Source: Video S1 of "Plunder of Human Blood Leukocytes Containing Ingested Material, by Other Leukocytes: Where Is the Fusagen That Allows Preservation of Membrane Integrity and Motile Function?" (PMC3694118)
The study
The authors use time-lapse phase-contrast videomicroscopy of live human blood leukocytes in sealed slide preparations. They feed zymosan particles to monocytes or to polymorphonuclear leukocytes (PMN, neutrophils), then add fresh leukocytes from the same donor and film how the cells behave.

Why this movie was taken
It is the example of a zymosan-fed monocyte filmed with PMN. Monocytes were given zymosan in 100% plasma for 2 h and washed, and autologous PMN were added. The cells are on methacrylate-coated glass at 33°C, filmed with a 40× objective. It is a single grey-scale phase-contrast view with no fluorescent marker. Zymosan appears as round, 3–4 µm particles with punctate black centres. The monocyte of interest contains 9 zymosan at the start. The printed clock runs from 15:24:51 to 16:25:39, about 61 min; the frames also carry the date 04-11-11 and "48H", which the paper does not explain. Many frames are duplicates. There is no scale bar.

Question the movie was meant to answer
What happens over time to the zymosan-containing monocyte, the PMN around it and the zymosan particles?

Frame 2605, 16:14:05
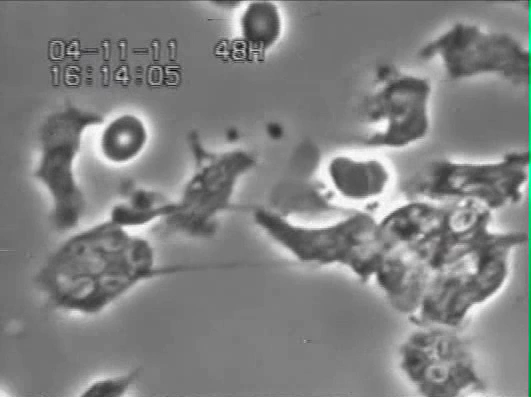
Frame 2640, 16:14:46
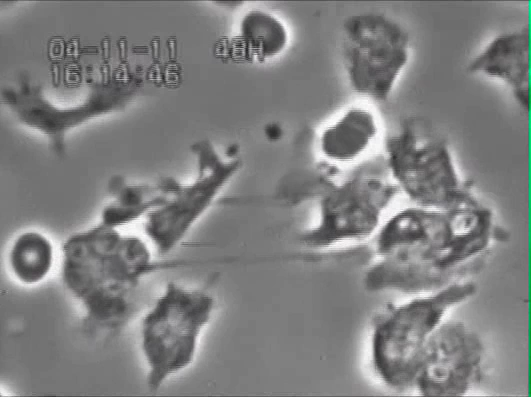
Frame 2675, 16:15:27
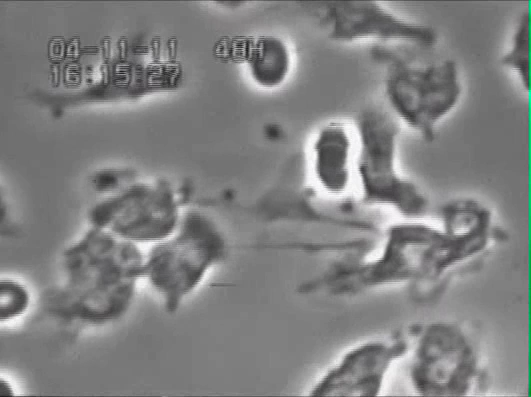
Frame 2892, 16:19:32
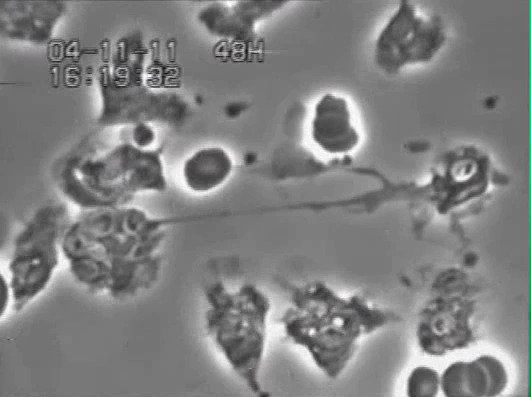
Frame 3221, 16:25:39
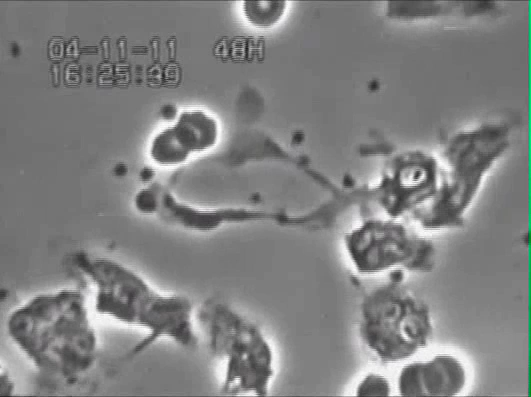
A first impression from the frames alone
The first attacker is itself crowded by neutrophils and then freezes in place. Seen: several neutrophils press around this carrier at 16:13:31 to 16:14:05. When they leave by about 16:16:48 it is dark, angular and spiky, and it changes little to the end apart from passing contacts. Unloaded neutrophils crawl freely nearby, and the carrier with five particles still ruffles. Inference: the attack may pass from the monocyte to a neutrophil that inherits its cargo, so the attacker becomes a target. Anchorage by the strands, or death caused by the earlier fight, are alternatives.

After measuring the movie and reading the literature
A looting neutrophil is mobbed, then goes still
In one film, one neutrophil carrying a yeast particle taken from a dying monocyte, already rounded and no longer crawling, was crowded by other neutrophils and came out completely still; whether they killed it is untested.

One of three particle carriers followed in this clip became still; it is one cell in one movie. No death dye was used, and no comparison of carriers with and without later contact is possible here, so cause is untested. None of three plundered neutrophils in Videos S4 and S5 froze (by eye, only one measured).

The stillness is real. I followed the particle and asked how closely the surrounding cell resembled itself later. At a 41 s lag the median similarity was 0.41-0.83 from 16:03 until the crowd left, then 0.97-0.98 whenever the cell was uncovered; at two minutes it was 0.27-0.52 before and 0.97 soon after. A stack of erythrocytes also scores 0.98, and a neutrophil that survived plunder in Video S4 scores 0.39. Some numbers cut the other way: the cell already scored 0.83 while rounded before the crowd, and the two-particle carrier, which did not freeze by eye, reached 0.89. Neighbours move in the same frames, so repeated frames are not the reason.

The order of events needs correcting. The carrier was not a free crawler that suddenly stopped. From about 16:03 it sat rounded beside the strands of the wrecked monocyte. Neutrophils touched it from about 16:06. It still reshaped, with its particle shifting, until about 16:11, though contacts could have contributed. From about 16:13 neutrophils lay over and against it; debris appeared beneath, and by about 16:14:40 the final angular outline was set. Migration was lost before the main crowd; shape change was lost during it.

The arrest probably lasts. Figure 1D, at 16:36:30 and eleven minutes after the film, shows by eye what appears to be the same cell at the strand node with one bright particle. The paper does not comment on it.

Death is the likeliest reading. Fresh neutrophils may have killed a live carrier, finished a failing one, or come to scavenge the attached monocyte remains. The particle was never removed, so the idea that inherited cargo made the cell a target is weak. Its identity as the first attacker is probable but passes through merged outlines.

The nearest paper opened is the source itself, which reports neutrophils plundering zymosan-fed neutrophils while both tend to stay functional. Swarming work describes rounded, immobile pioneers that draw others. What remains new is a single example of a plunderer that was crowded and went still, not found in those searches. A death dye, and carriers scored with and without later contact, would decide what it means.

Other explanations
1. Already failing from the first fight, with neutrophils coming to a dying cell (~40%). For: rounded and non-migrating from 16:03, similarity already 0.83 at 41 s; in known swarms a rounded non-motile pioneer comes first. Against: particle movement and reshaping at 2263-2461, though contacts could have pushed it passively.
2. Anchorage by the strands only (~5%). For: strands run to the cell throughout. Against: a tethered live cell should still ruffle, and this one reshaped beside them before 2545.
3. Zymosan-driven death independent of neighbours (~10%). For: plausible in loaded neutrophils. Against: no swelling or pale nuclear cloud seen; only one particle; more heavily loaded carriers did not freeze.
4. Alive but resting (~5-10%). For: no dye; the two-particle carrier also scores up to 0.89. Against: 0.97-0.98, and little apparent change ~20 min later in Figure 1D.
Separate identity doubt (~15-20%): not the first attacker, or a monocyte remnant; outlines merge at 811-1333.
Imaging artefact such as repeated frames or focus loss (<2%): neighbours move in the same frames.

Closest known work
Nearest opened: PMC3694118 (source, read in full): neutrophils plunder zymosan-fed neutrophils; differs in that victims stay functional and no aggressor is said to become a target. PMC8298094 (opened, passages): in zebrafish swarms a rounded, non-motile pioneer neutrophil becomes the focus for others and releases chromatin; differs in that arrest precedes the swarm, in wounded tissue, with no stolen cargo. PMC10777075 (opened, passages): crowding neutrophils die more when Arp2/3 is inhibited; no attack on a carrier. Not opened (abstract openings only): PMC1716176, neutrophils phagocytose apoptotic or necrotic neutrophils in lung; PMC6746390, conidia pass from neutrophils to macrophages; PMC10980821, trap-releasing neutrophils induce it in neighbours. What is left as new: one example of a neutrophil that took its particle from a monocyte, was then crowded, and became still. None found describes that; the search covered titles and abstracts only.

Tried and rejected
First template tracks drifted at stage jumps and after 2863; replaced by anchored tracks, of which a few frames are still misplaced (1813, 1885, 2257), mostly filtered by score. Area before/after rejected because masks were clipped or failed. S5 motility score rejected because tracking was lost after ~3137. Strands alone as the cause: unlikely, since the cell reshaped beside them. The particle as the prize: not supported, it was never removed. Not run: a dye test (impossible), individual tracking of S2 carriers, a pixel match of Figure 1D to the movie (matched by eye only).

